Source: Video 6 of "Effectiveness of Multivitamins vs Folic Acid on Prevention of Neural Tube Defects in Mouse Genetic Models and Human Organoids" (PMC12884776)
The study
The authors grow neural tube-like organoids from human iPS cells in Matrigel, using a 6-day induction, and compare how folic acid alone, multivitamins/minerals or inositol alone affect cell behaviours relevant to neural tube closure. The organoids are elongated neuroepithelia around a single lumen; the surface facing the lumen is apical and the outer surface is basal.

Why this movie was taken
It is the inositol-alone condition (label INO) in a set of movies that also covers control, folic acid and multivitamin media. The organoid comes from the WTC iPS line with one allele of histone H2B (HIST1H2BJ) tagged with mEGFP, without the GCN5 mutation studied elsewhere. Green shows chromatin, so nuclei and mitotic chromosomes are visible. Single panel, spinning-disc confocal, imaged between induction days 5 and 6; about 5 slices 2.5 µm apart were taken per time point (whether a slice or a projection is shown is not stated). One frame every 3 min for 3 h; clock in h:min:s. Scale bar 15 µm.

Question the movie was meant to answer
How many cells divide in the organoid during the recording when the medium is supplemented with inositol alone, and how long does each stage of mitosis last?

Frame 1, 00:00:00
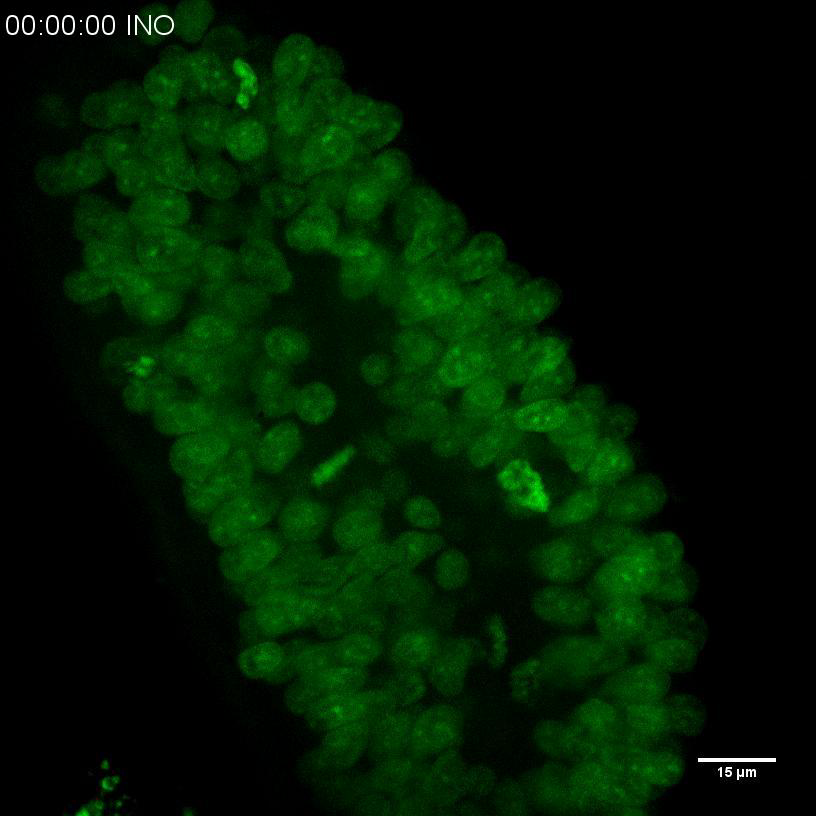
The organoid is a pseudostratified neuroepithelium: progenitors span a wall from basal outer face to apical lumen, with nuclei staggered at different depths. In such epithelia nuclei move with the cell cycle, replicating DNA away from the lumen and returning apically to round up and divide, so growth depends on how often cells enter mitosis and how quickly they complete it. H2B-mEGFP rides on chromatin, letting each division be staged and timed in inositol-alone medium; judging any inositol effect requires the companion movies.

At the start most cells are in interphase, their oval nuclei packed several deep around the dark, narrow lumen, but the tissue is already cycling. On one wall a cell beside the lumen holds its chromosomes in a compact edge-on plate, consistent with metaphase. The plate lies across the organoid's long axis, so its spindle probably runs along the epithelium, which would leave both daughters in the wall. Opposite, a cell has condensed chromosomes in an irregular ring, probably prometaphase. Farther along the lumen are another plate-like figure and a fainter clumped one, and condensed chromatin also sits near the rounded end. A speckled bright cluster near the basal edge could instead be a dying cell.

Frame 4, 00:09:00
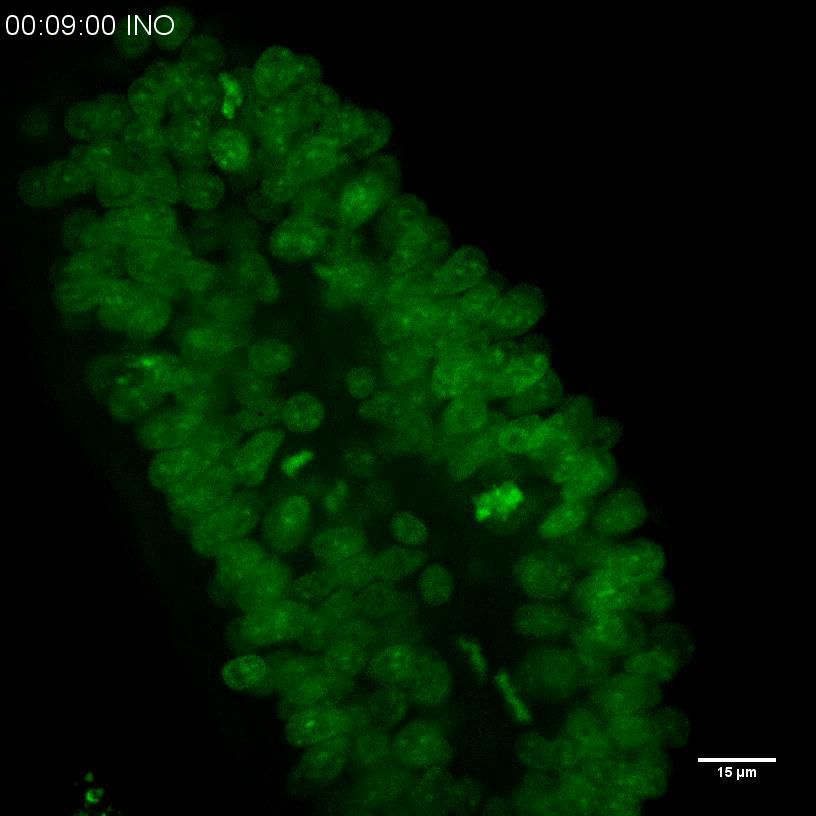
The cell that began in metaphase beside the lumen has now passed the anaphase checkpoint and segregated its chromosomes. Its plate held through 3 min, was gone by 6 min, where the chromatin looked like a hollow ring (probably separating sister sets), and by 9 min two short bars lay about 10 µm apart. This speed fits the switch-like cleavage of cohesin after APC/C activation. The sisters moved apart roughly along the epithelium, supporting the earlier spindle prediction, so both daughters probably stay in the wall.

The opposite cell drew its ring of chromosomes into a thick band with ragged arms by 3 min and has held it since, so it is probably at or near metaphase, waiting for its last chromosomes to align. Farther along the lumen, the faint clump sharpened into a plate by about 6 min, while its plate-like neighbour has not separated. Toward the rounded end, a bright bar lay edge-on beside the lumen at 3-6 min and is gone now; it may be another metaphase plate. The basal speckled cluster only rearranged its fragments, forming no plate, so cell death remains possible.

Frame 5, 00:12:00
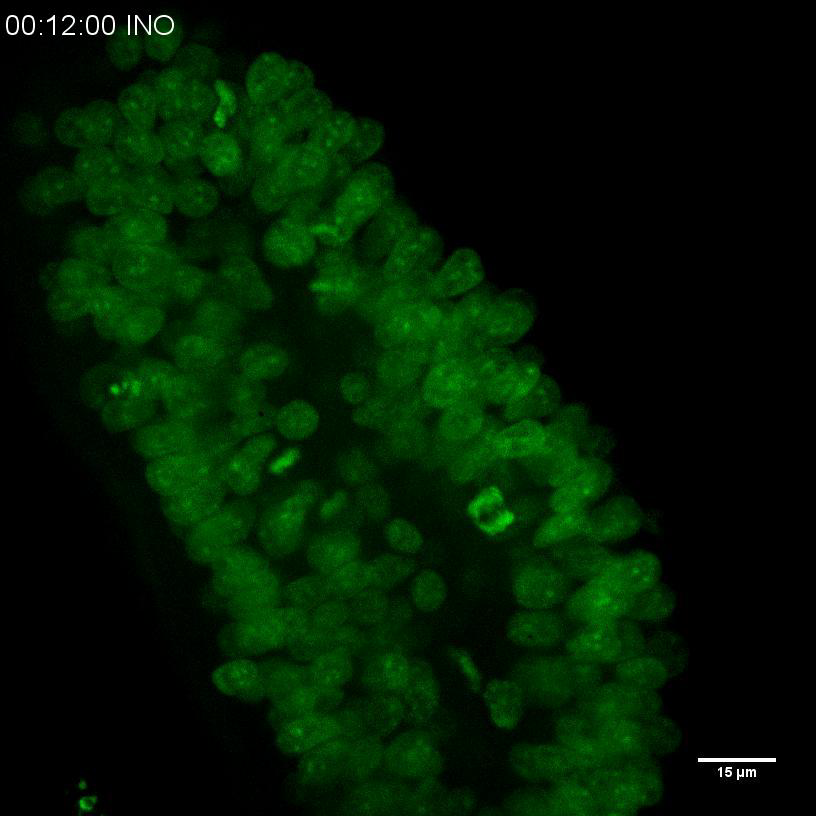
The cell across the lumen has probably just entered anaphase. Its thick chromosome band opened within 3 min into two roughly parallel bands about 5 µm apart, still joined at their ends, probably by trailing chromosome arms. A ring of chromosomes seen end-on remains possible unless the bands part further. They are separating along the epithelium, which would again keep both daughters in the wall.

The first dividing cell has pushed its sister sets from about 10 to 13 µm apart, which suggests spindle elongation; both are still compact, so nuclei have not visibly re-formed. Farther along the lumen, one plate persists while its neighbour, a clean plate 3 min ago, has become a broad, mottled mass, either a tilting plate or early separation. Toward the rounded end, two thin parallel bars about 11 µm apart flank the place where the single bar lay at 3-6 min, so they are probably another sister pair, though both overlie interphase nuclei. The basal fragments are now discrete beads, strengthening the case for cell death.

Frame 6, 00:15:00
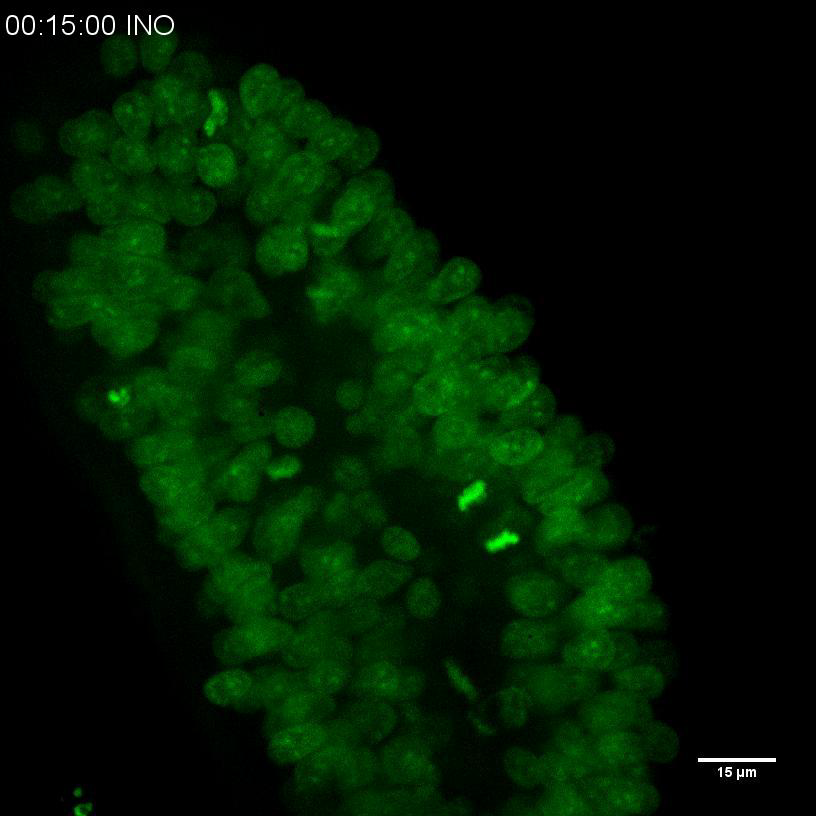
The cell across the lumen was indeed in anaphase: its joined chromatin bands are now two compact, dense bars about 11 µm apart, up from about 5 µm. That rules out an end-on ring, and no lagging chromatin shows between them. The rate, roughly 2 µm/min, fits combined chromosome-to-pole movement and spindle elongation. The sisters are parting mainly along the lumen, so both probably keep apical contact. The spacing matches the first cell's early anaphase, so the two divisions seem to run at similar speed.

That first cell is probably entering telophase: its brighter sister set has become plumper and less bar-like, while the other is now dim, through decondensation or leaving the focal plane.

Farther along the lumen, one plate still has not separated. Its mottled neighbour has entered anaphase: the chromatin has split into an oval and a crescent about 7 µm apart, still joined by a faint rim, so separation began between 9 and 15 min. These sisters part across the organoid's long axis, probably on a spindle tilted in depth. The basal beads have drawn together into a tighter cluster, still more like a dying cell than a mitotic one.

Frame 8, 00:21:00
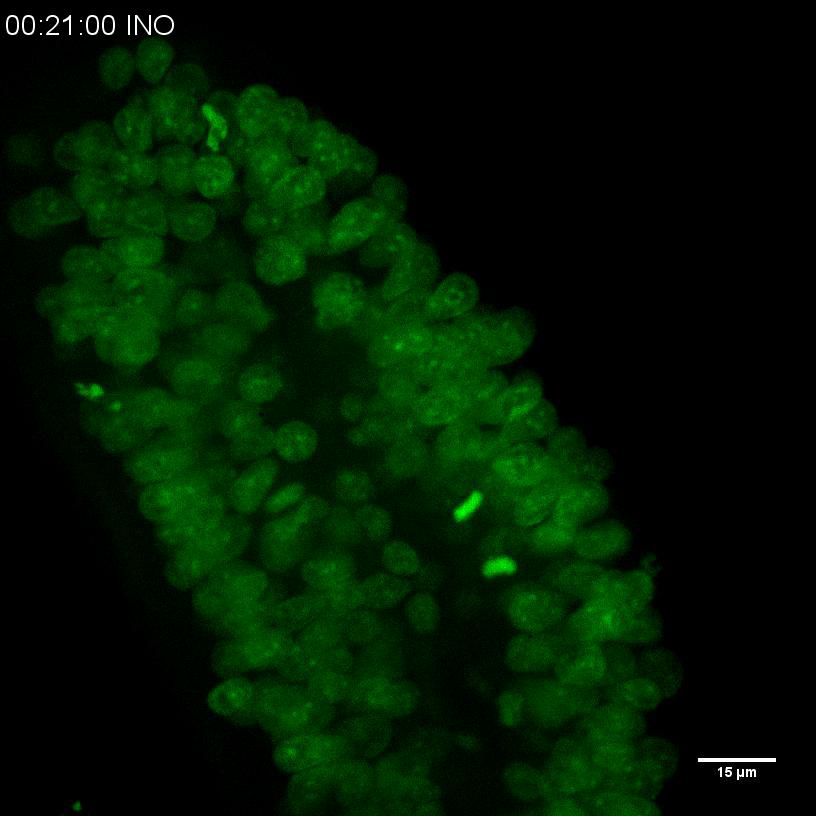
The second division has moved from rapid chromosome segregation into slower spindle elongation and probably early telophase. Its sister sets parted from about 11 to 12 to 13 µm, roughly 0.4 µm/min against 2 µm/min before, as expected once chromosomes have reached the poles. Their outlines have smoothed and one set has curved, but both stay dense, so decondensation has barely begun. The first cell is further along: its traceable daughter has dimmed into a smooth, slender oval, consistent with a re-forming nucleus about 15 min after anaphase began.

Farther along the lumen, the persistent plate has also divided. By 18 min it was replaced by two faint parallel bars about 5 µm apart, so anaphase began between 15 and 18 min; the bars are dim because the cell is probably leaving the focal plane. Its neighbour's sisters have moved from about 7 to 11 µm apart, the one nearer the wall now a compact block and the other faint.

Condensed chromatin at the rounded end stays ragged, without separating. The basal fragments shifted about 5 µm outward to the tissue edge, which fits a dying cell being shed basally, though different fragments may have entered focus.

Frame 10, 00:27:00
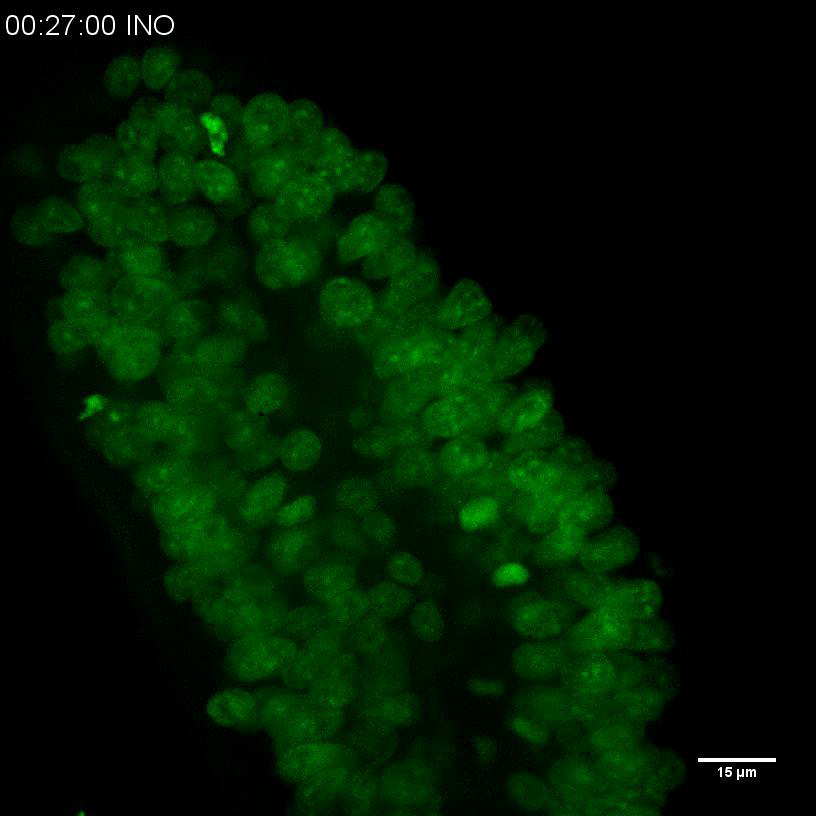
The second division has finished pulling its sisters apart and is now rebuilding nuclei. The sister chromatin sets stay about 13 µm apart, so spindle elongation has stopped. By 24 min one set is bulging, and by 27 min both are wider, smoother and dimmer blocks, as expected when chromosomes decondense inside re-forming envelopes. This change occurs in both sisters together, so focus is a weaker explanation. Visible decondensation therefore begins roughly 12 to 15 min after anaphase onset, matching the first cell, whose traceable daughter remains a smooth oval.

Farther along the lumen, two faint chromatin bodies keep about 12 µm between them. Their positions suggest that they are not sisters: one probably comes from the plate that divided at 15-18 min, the other from its neighbour, whose wall-side daughter is still a dense bar about 9 µm away, roughly 12-15 min after its anaphase.

Condensed chromatin at the rounded end has become shorter and clumpier without aligning or separating, which now favours a dying or arrested cell over normal mitosis. The basal fragments stay at the tissue edge with no further outward movement, so shedding is not yet supported.

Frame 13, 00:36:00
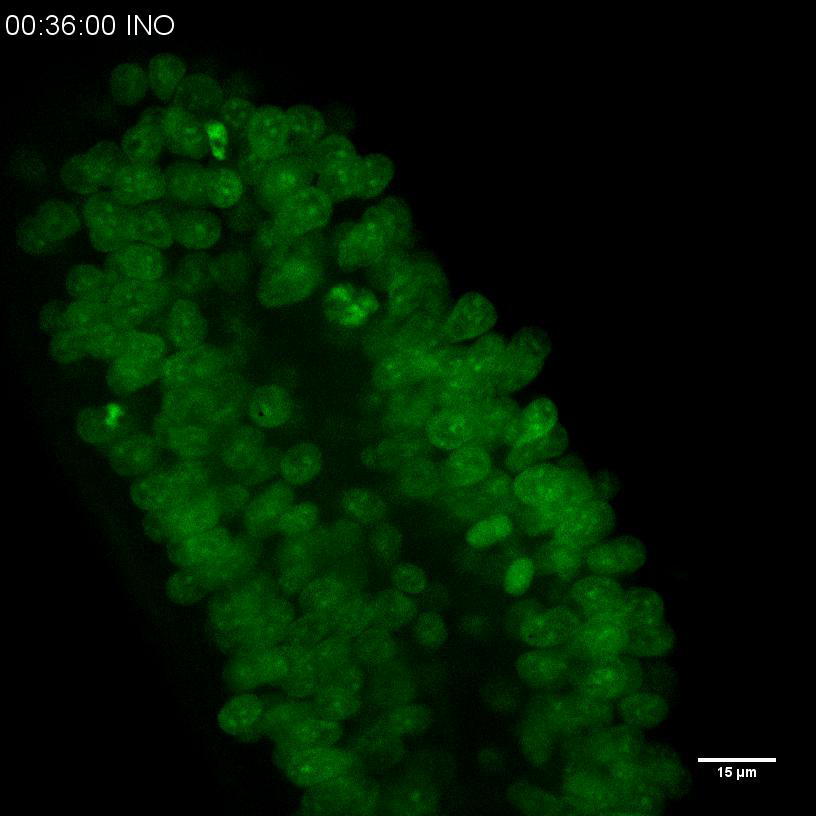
A new progenitor has entered mitosis in the wall beside the lumen, toward the rounded end, giving this movie its first division followed from interphase. Its large, round, smooth-edged nucleus, about 10 µm across, was already apical at 27 min, as expected for a G2 nucleus that has finished migrating. By 30 min its chromatin was granular, with dense patches along the rim (prophase). By 33 min the smooth outline had gone, so the envelope probably broke down between 30 and 33 min. By 36 min thick chromosome clumps remain unaligned, consistent with prometaphase.

The second division's daughters are now smooth, dimmer ovals, lengthening across the wall as interphase nuclei do, though still denser than their neighbours. They lie about 10 µm apart instead of 13, which may reflect relaxation after the spindle disassembles, or tilt.

The basal fragments have compacted against a nucleus just inside the tissue edge, so my shedding idea weakens; engulfment by a neighbour is possible. The clump at the rounded end still has not aligned.

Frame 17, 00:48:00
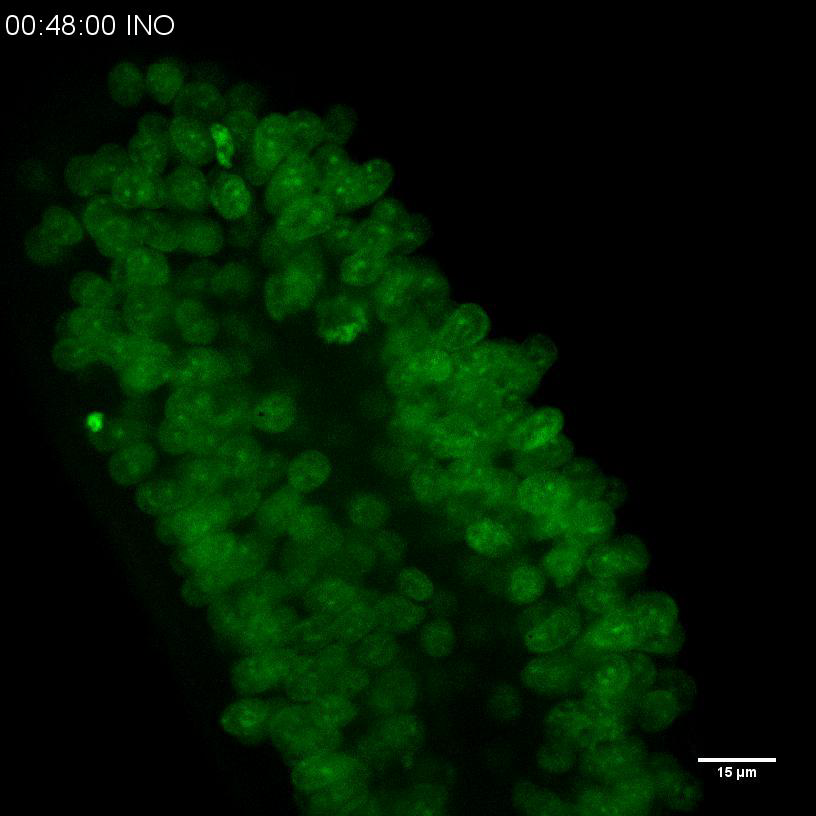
The newest dividing cell beside the lumen is still in prometaphase at least 15 min after its nuclear envelope broke down. Its clumps opened into an irregular ring by 39-42 min, probably chromosomes arranged around the forming spindle. By 48 min most visible chromatin lies in a ragged band toward the lumen, with fainter material behind it. This could be early plate assembly or a tilted ring, but no clean metaphase plate or separation is visible, so the spindle checkpoint has probably not been satisfied.

The second division's daughters have almost returned to interphase chromatin density about 36 min after anaphase onset. Both are broader and textured, and remain beside the lumen without clear basal migration.

The basal fragments have condensed into one dense bead and moved outward past the adjacent nucleus. This supports pyknosis and revives basal shedding over engulfment. The rounded-end clump remains ragged and unaligned after 48 min, further favouring death or arrest.

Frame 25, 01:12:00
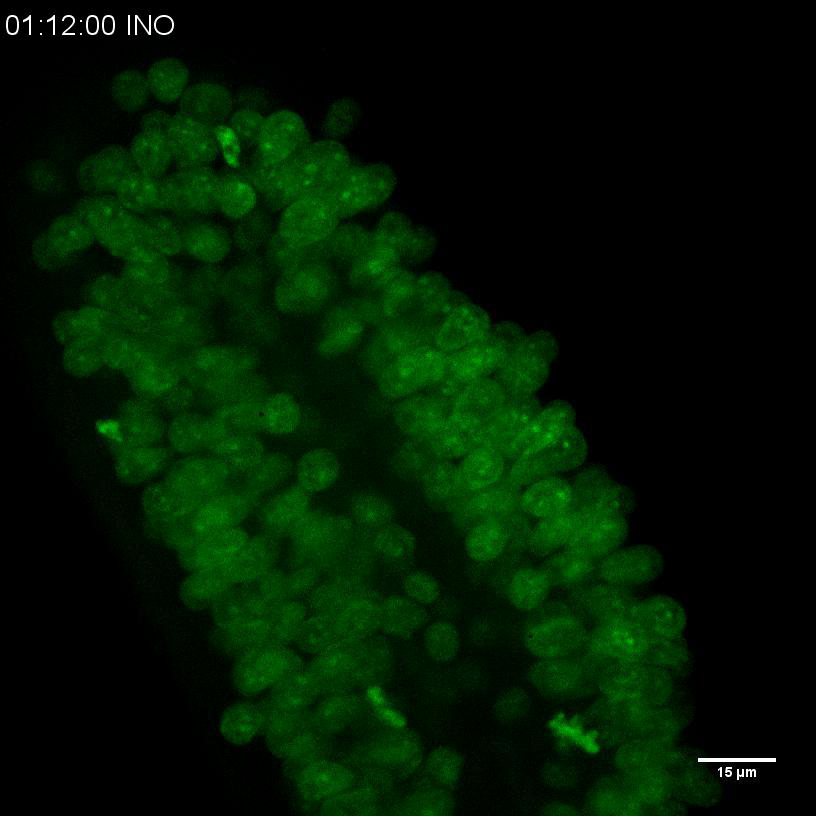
The tissue keeps feeding progenitors into mitosis, with two more cells condensing chromosomes beside the lumen, far from the rounded end. One, on the same wall as the previous dividing cell, has a coarse, thread-filled nucleus at 51 min (prophase), clumps without a smooth outline at 54 and a star of chromosome arms at 57 (prometaphase), so its envelope broke down at about 51-54 min. By 69-72 min it has drawn the arms into an 11 µm plate with some still protruding, so congression took roughly 12-18 min. Opposite, scattered clumps at 63 min become a thin plate by 69-72. The first plate lies oblique to the lumen, while this one runs nearly along it, so either spindle may still rotate.

The previous cell's ragged band at 48 was not a stable plate: its chromosomes were back in a rounded mass by 54 min. By 60 min they had split into two adjoining lobes about 5-6 µm apart, which smoothed at 63-66 and now overlap as an oval. These are probably sister sets on a spindle steeply tilted in depth, with anaphase at about 57-60 min, 24-30 min after envelope breakdown.

The basal fragments remain at the tissue edge, unshed, and the rounded-end clump still has not divided.

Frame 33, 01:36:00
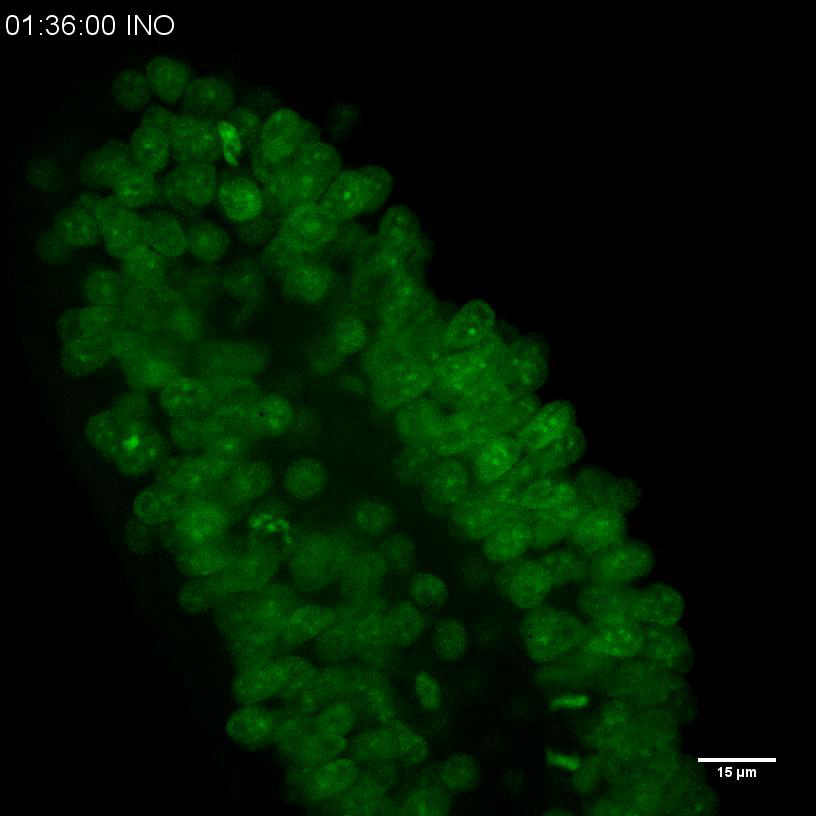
The best-tracked metaphase cell has now divided, showing that it can reorient its spindle before separating its chromosomes. Its plate tightened and lost its protruding arms, rocked at oblique angles until 84 min, then by 87-90 min lay nearly across the wall. Cortical dynein pulling on astral microtubules probably drives such turning. Its sisters were about 6-7 µm apart at 93 min and are two clean bars about 11 µm apart along the wall now, so both daughters probably stay apical. Anaphase began between 90 and 93 min, after about 21 min in metaphase and 36-42 min from envelope breakdown. A small dense bar beside this plate at 78-81 min loosened into a smooth oval by 87, probably one daughter of another division.

Across the lumen, the thinner plate tilted between bar and ring until 87 min and divided in the same 90-93 min window. Its sisters, about 7 µm apart at 93 and 9 µm now, part across the organoid's long axis, one toward the lumen, so this division may not be planar.

On that wall, another large, smooth nucleus turned granular by 87 min and is now bright clumps: prometaphase, with envelope breakdown probably between 87 and 93 min.

The basal bead has moved inward among nuclei, favouring neighbour engulfment over shedding; the rounded-end clump remains undivided.

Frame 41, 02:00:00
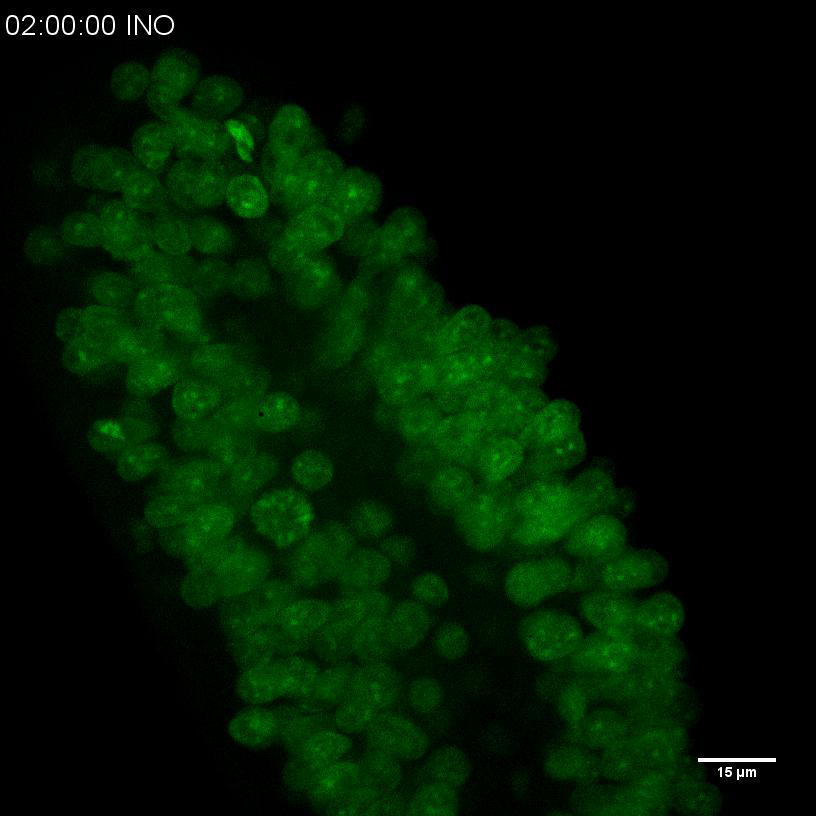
The cell in prometaphase beside the lumen has spent this interval gathering its chromosomes without visibly separating them. They form an open ring at 99-102 min, a U-shaped mass at 105, then from 108 min a rosette with arms radiating from its centre, now about 12 µm wide. That matches the 11 µm plate seen edge-on in the earlier division, so this is probably a metaphase or near-metaphase plate seen face-on, with its spindle along the viewing axis. It has held this form for at least 12 min, so the spindle checkpoint is probably still unsatisfied.

On the opposite wall, the divided cell's daughters have rebuilt their nuclei. Their chromatin bars stay near 12 µm apart, thicken by about 108 min and are now smooth, dim ovals, again beginning visible decondensation roughly 15-20 min after anaphase onset.

The lumen-side daughter of the division opposite them opened into a hollow oval at 102 min and was a dim, round nucleus by 105, which has persisted. It rebuilt its nucleus about 9-15 min after anaphase, a little sooner than the others. The rounded-end clump remains undivided, and the basal fragments are still retained.

